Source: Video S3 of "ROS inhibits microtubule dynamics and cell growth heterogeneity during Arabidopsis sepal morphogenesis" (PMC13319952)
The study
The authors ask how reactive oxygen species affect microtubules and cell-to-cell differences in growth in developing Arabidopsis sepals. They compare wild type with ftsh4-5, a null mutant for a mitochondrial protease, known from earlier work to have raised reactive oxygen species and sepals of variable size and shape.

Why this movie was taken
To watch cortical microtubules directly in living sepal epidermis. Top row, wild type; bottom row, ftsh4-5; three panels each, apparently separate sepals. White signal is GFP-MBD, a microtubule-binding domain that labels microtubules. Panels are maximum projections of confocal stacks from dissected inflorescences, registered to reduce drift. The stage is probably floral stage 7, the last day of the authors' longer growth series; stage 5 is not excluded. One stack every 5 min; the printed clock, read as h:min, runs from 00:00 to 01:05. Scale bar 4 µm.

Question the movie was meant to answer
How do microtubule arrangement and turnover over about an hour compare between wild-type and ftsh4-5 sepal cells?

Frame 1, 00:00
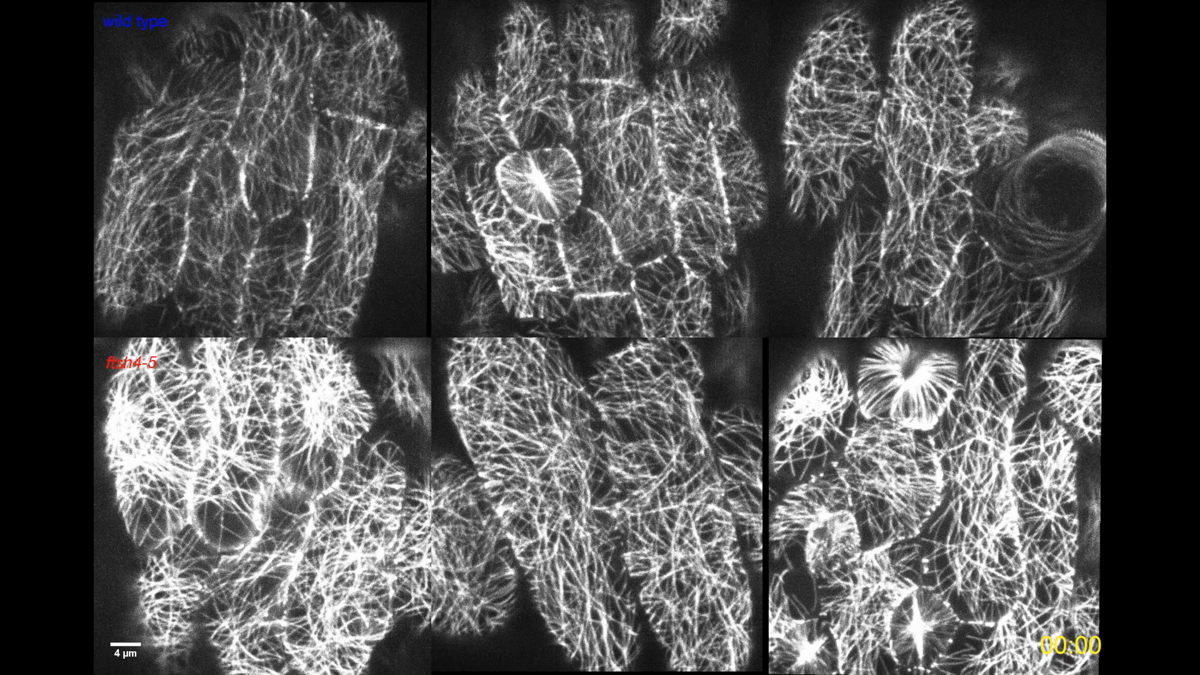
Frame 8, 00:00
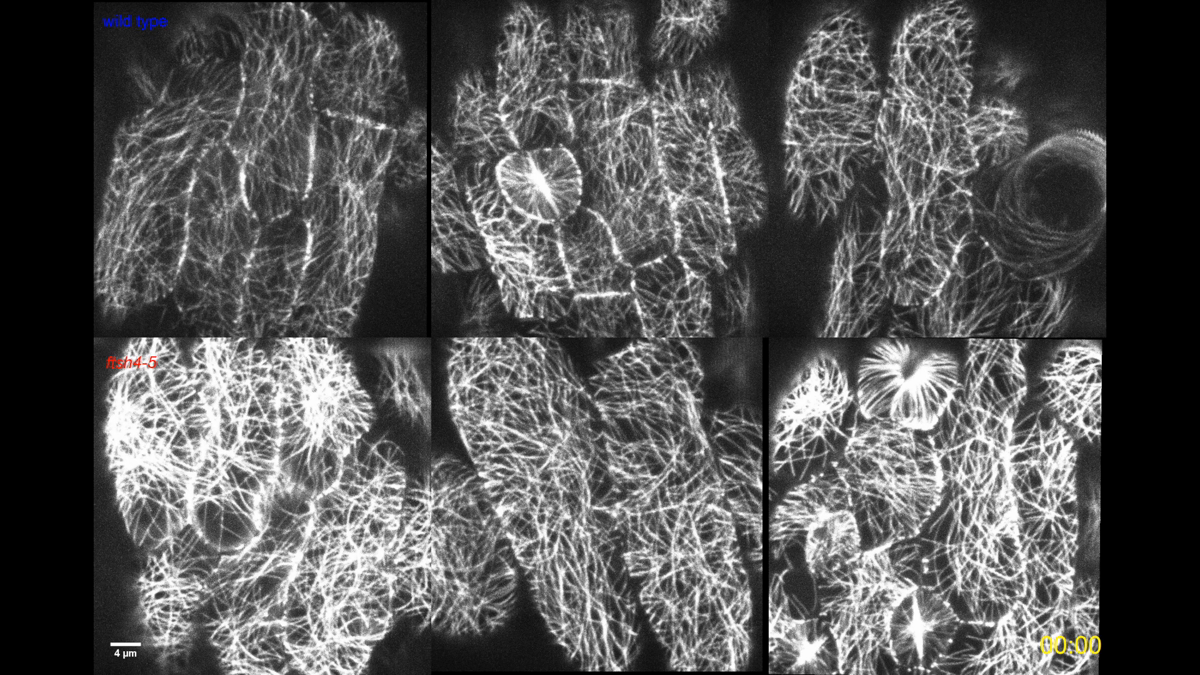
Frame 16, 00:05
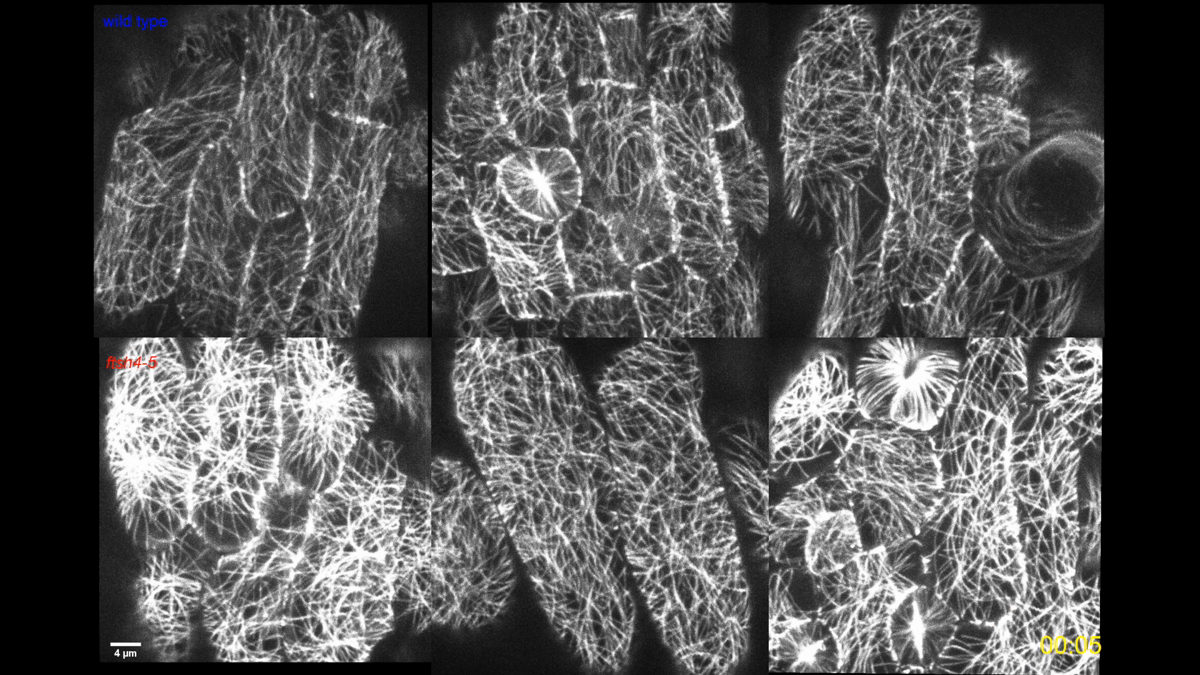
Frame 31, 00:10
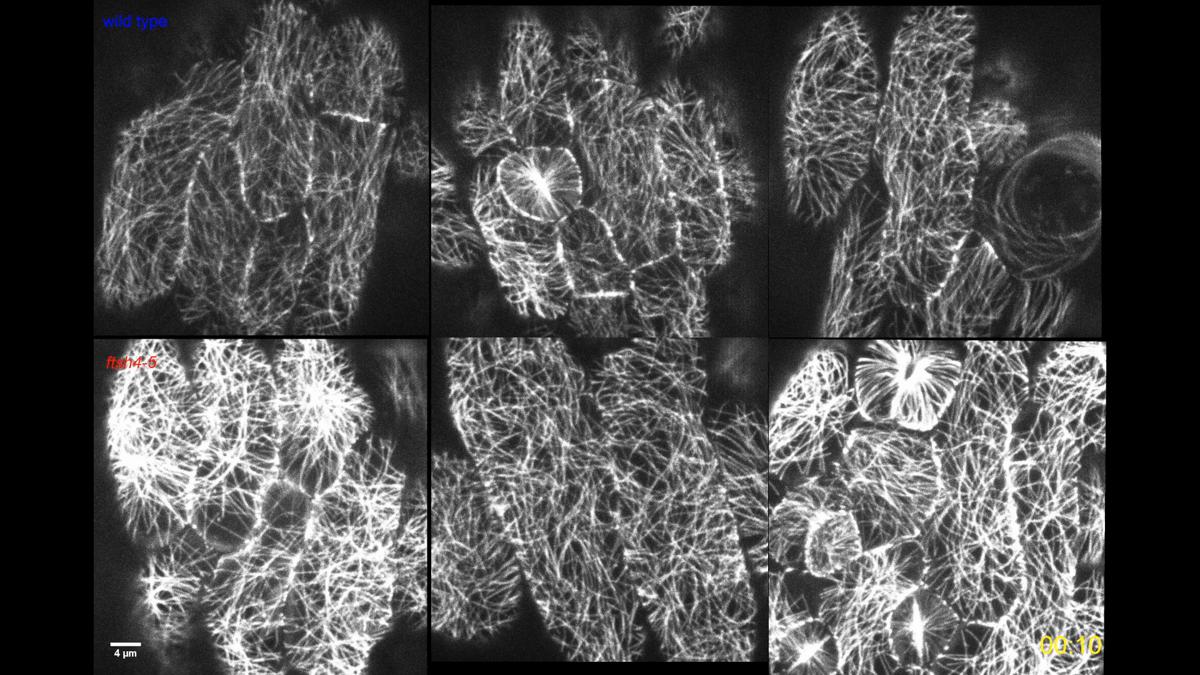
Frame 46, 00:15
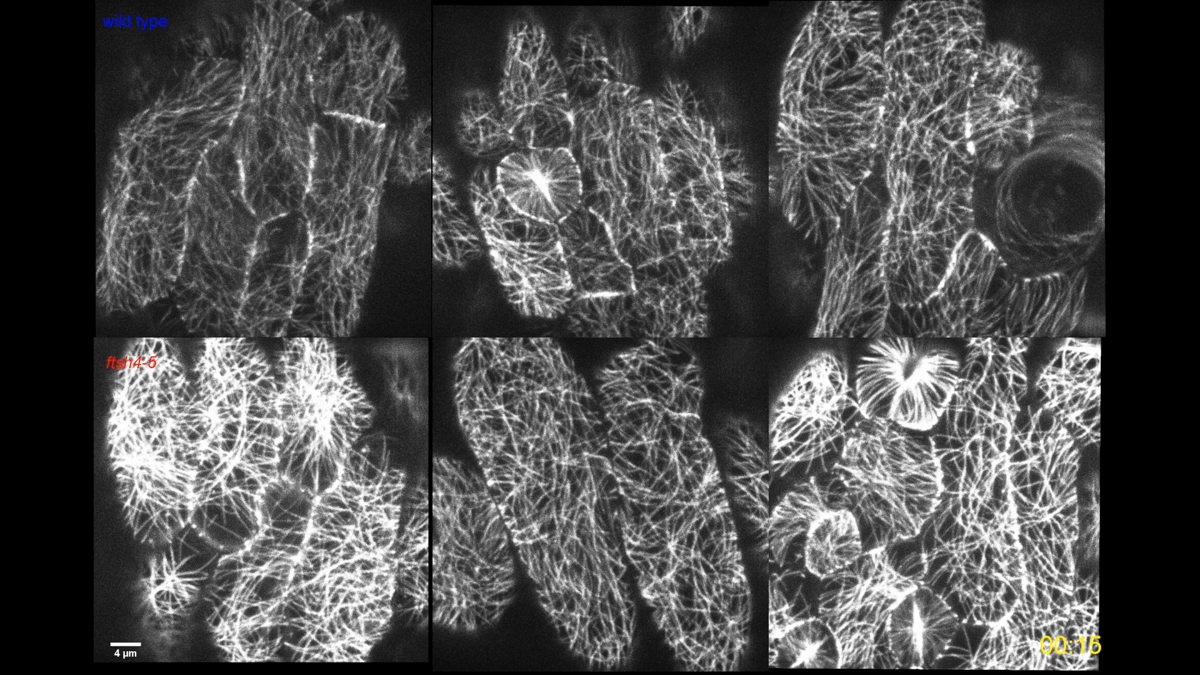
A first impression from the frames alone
Slow strand turnover goes with crossed, bright arrays, not with the mutant genotype as a whole. Frames: crossed cells in two mutant sepals keep many strands over 5-10 min, including a long arc from 00:15 to 00:25, while the third mutant sepal replaces strands about as fast as wild type. Inference: variability between mutant sepals may extend to microtubule lifetime, fitting a mutant known for variable sepals. Crossed geometry, higher oxidant level, or a dose effect of the MBD reporter could each stabilise strands. MBD is known to bundle microtubules, so the confound is serious.

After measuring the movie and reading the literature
Two of three mutant sepals keep microtubules longer
In two of three mutant Arabidopsis sepals in this film, microtubule strands stay in place longer over five minutes than in the three wild-type sepals, while the third mutant sepal scores like wild type; the paper already says crisscrossed strands persist longer, and the third sepal may be misjudged because it moves most.

Cortical microtubules in these sepal cells are rebuilt continually. The question is whether the ftsh4-5 mutant slows this everywhere or only in some sepals. One control is missing: the test of whether the third mutant sepal only looks fast because it moves gave no output.

The film contains 14 real time points. After five minutes, small registered patches score 0.34-0.44 in the three wild-type sepals. Two of three mutant sepals score 0.56 and 0.59, the third 0.40; chance is 0.21. A separate count of strand pixels still in place agrees (26-31%, 40 and 45%, 29%; chance 14%), although the most prominent ridges survive as well or better in wild type. Adding noise, matching brightness and dropping saturated patches leave the gap; clipping narrows it. By 30 min even slow sepals are near chance, so the strands are longer-lived, not static.

The split is not clean. Eight of ten boxes in the slow sepals score high; two do not. One of 14 wild-type boxes reaches 0.58. The third mutant sepal has the poorest whole-field match (0.48).

Cause was not tested. Brightness separates the sepals and correlates across 29 boxes (rho 0.45), but not within sepals. Local anisotropy does not separate slow from fast, and the fast mutant sepal also has crossing strands. Arrays with darker gaps persist more, an exploratory result. Bundled crisscross patches are the best reading, an inference; MBD reporter dose remains open.

Other movies are mixed. In mmc3, two of four mutant panels are slow, and not brighter than wild type. In mmc4 all four are slow, against a split. In mmc5, the early stage, there is no genotype difference.

The paper already reports, from this movie, that crisscrossed microtubules persist longer in ftsh4-5, and names bundling and the MBD reporter as limits. Its Figure 5M shows one of the two slow sepals. Figure S6 and the supplement text give no turnover per sepal. I found nothing nearer in print.

What is left is a caution: one of three mutant sepals in this film scores like wild type, by a measure that motion could lower. A low-dose tubulin marker, with lifetime measured per cell against array type and reporter level, would decide between bundling, dose and motion.

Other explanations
1. Reporter dose: MBD binding prolongs or bundles strands. For: the 2 slow sepals are the 2 brightest; across 29 boxes rho 0.45, p=0.013 with brightness; the authors concede MBD may enhance stability, and the TUB6 marker shows longitudinal rather than crisscrossed arrays. Against: within sepals brightness does not predict persistence (rho -0.16 to 0.07); 2 of 10 boxes in the bright sepals score 0.34 and 0.44; slow mmc3 panels are not brighter than WT. Brightness mixes bundling, expression and gain, so dose is not excluded. About 25%.
2. Stage or position: mutant sepal 3 has guard-cell-like radial cells, sepal 2 none. Against: WT2 has one and is fast; sepal 1 shows no clear stomata and is slow. Untested. About 10%.
3. Movement or focus lowers mutant sepal 2, and all three mutants are really slow. For: coarse match 0.48; 4 of 4 mutant panels slow in mmc4. Against: shift and rotation search leave it at 0.42. The deciding control failed. About 15%.
4. Saturation or noise creates the slow sepals: tested and rejected as the whole cause, though clipping narrows the gap.

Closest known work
Nearest: PMC13319952 (the source, passages opened): same claim that crisscrossed strands persist longer, same reporter caveat. Left as new: only a number per sepal and box, and that 1 of 3 mutant sepals scores like wild type. PMC12132203 (preprint, opened): same claim; notes natural variation in ftsh4-5 severity when explaining variable rescue. PMC8173746 (opened): root microtubules resist drugs more when expansion is suppressed, GFP-MAP4 discussed as confound; different organ, fixed tissue, no variability between organs. PMC6203401 (opened): altered ROS disturbs microtubule ordering in petal cells; no lifetimes in the passages read. PMC6124560 (not opened, abstract opening only): EB1 affects organisation and bundling without significant change in dynamics. Searches for turnover varying between organs of one genotype found nothing nearer.

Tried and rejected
Saturation and noise as the whole cause; strand density as the cause (simulation). Brightness as a patch-level predictor within sepals. Local anisotropy as the discriminator. Strand width: no clear relation (rho 0.32, p=0.09; mutant only 0.13, p=0.66). Panel overlap: no pair in the main movie exceeded the 0.6 threshold. The shear/wider-search test for mutant sepal 2 and the box-level significance test gave no output, so neither is used.

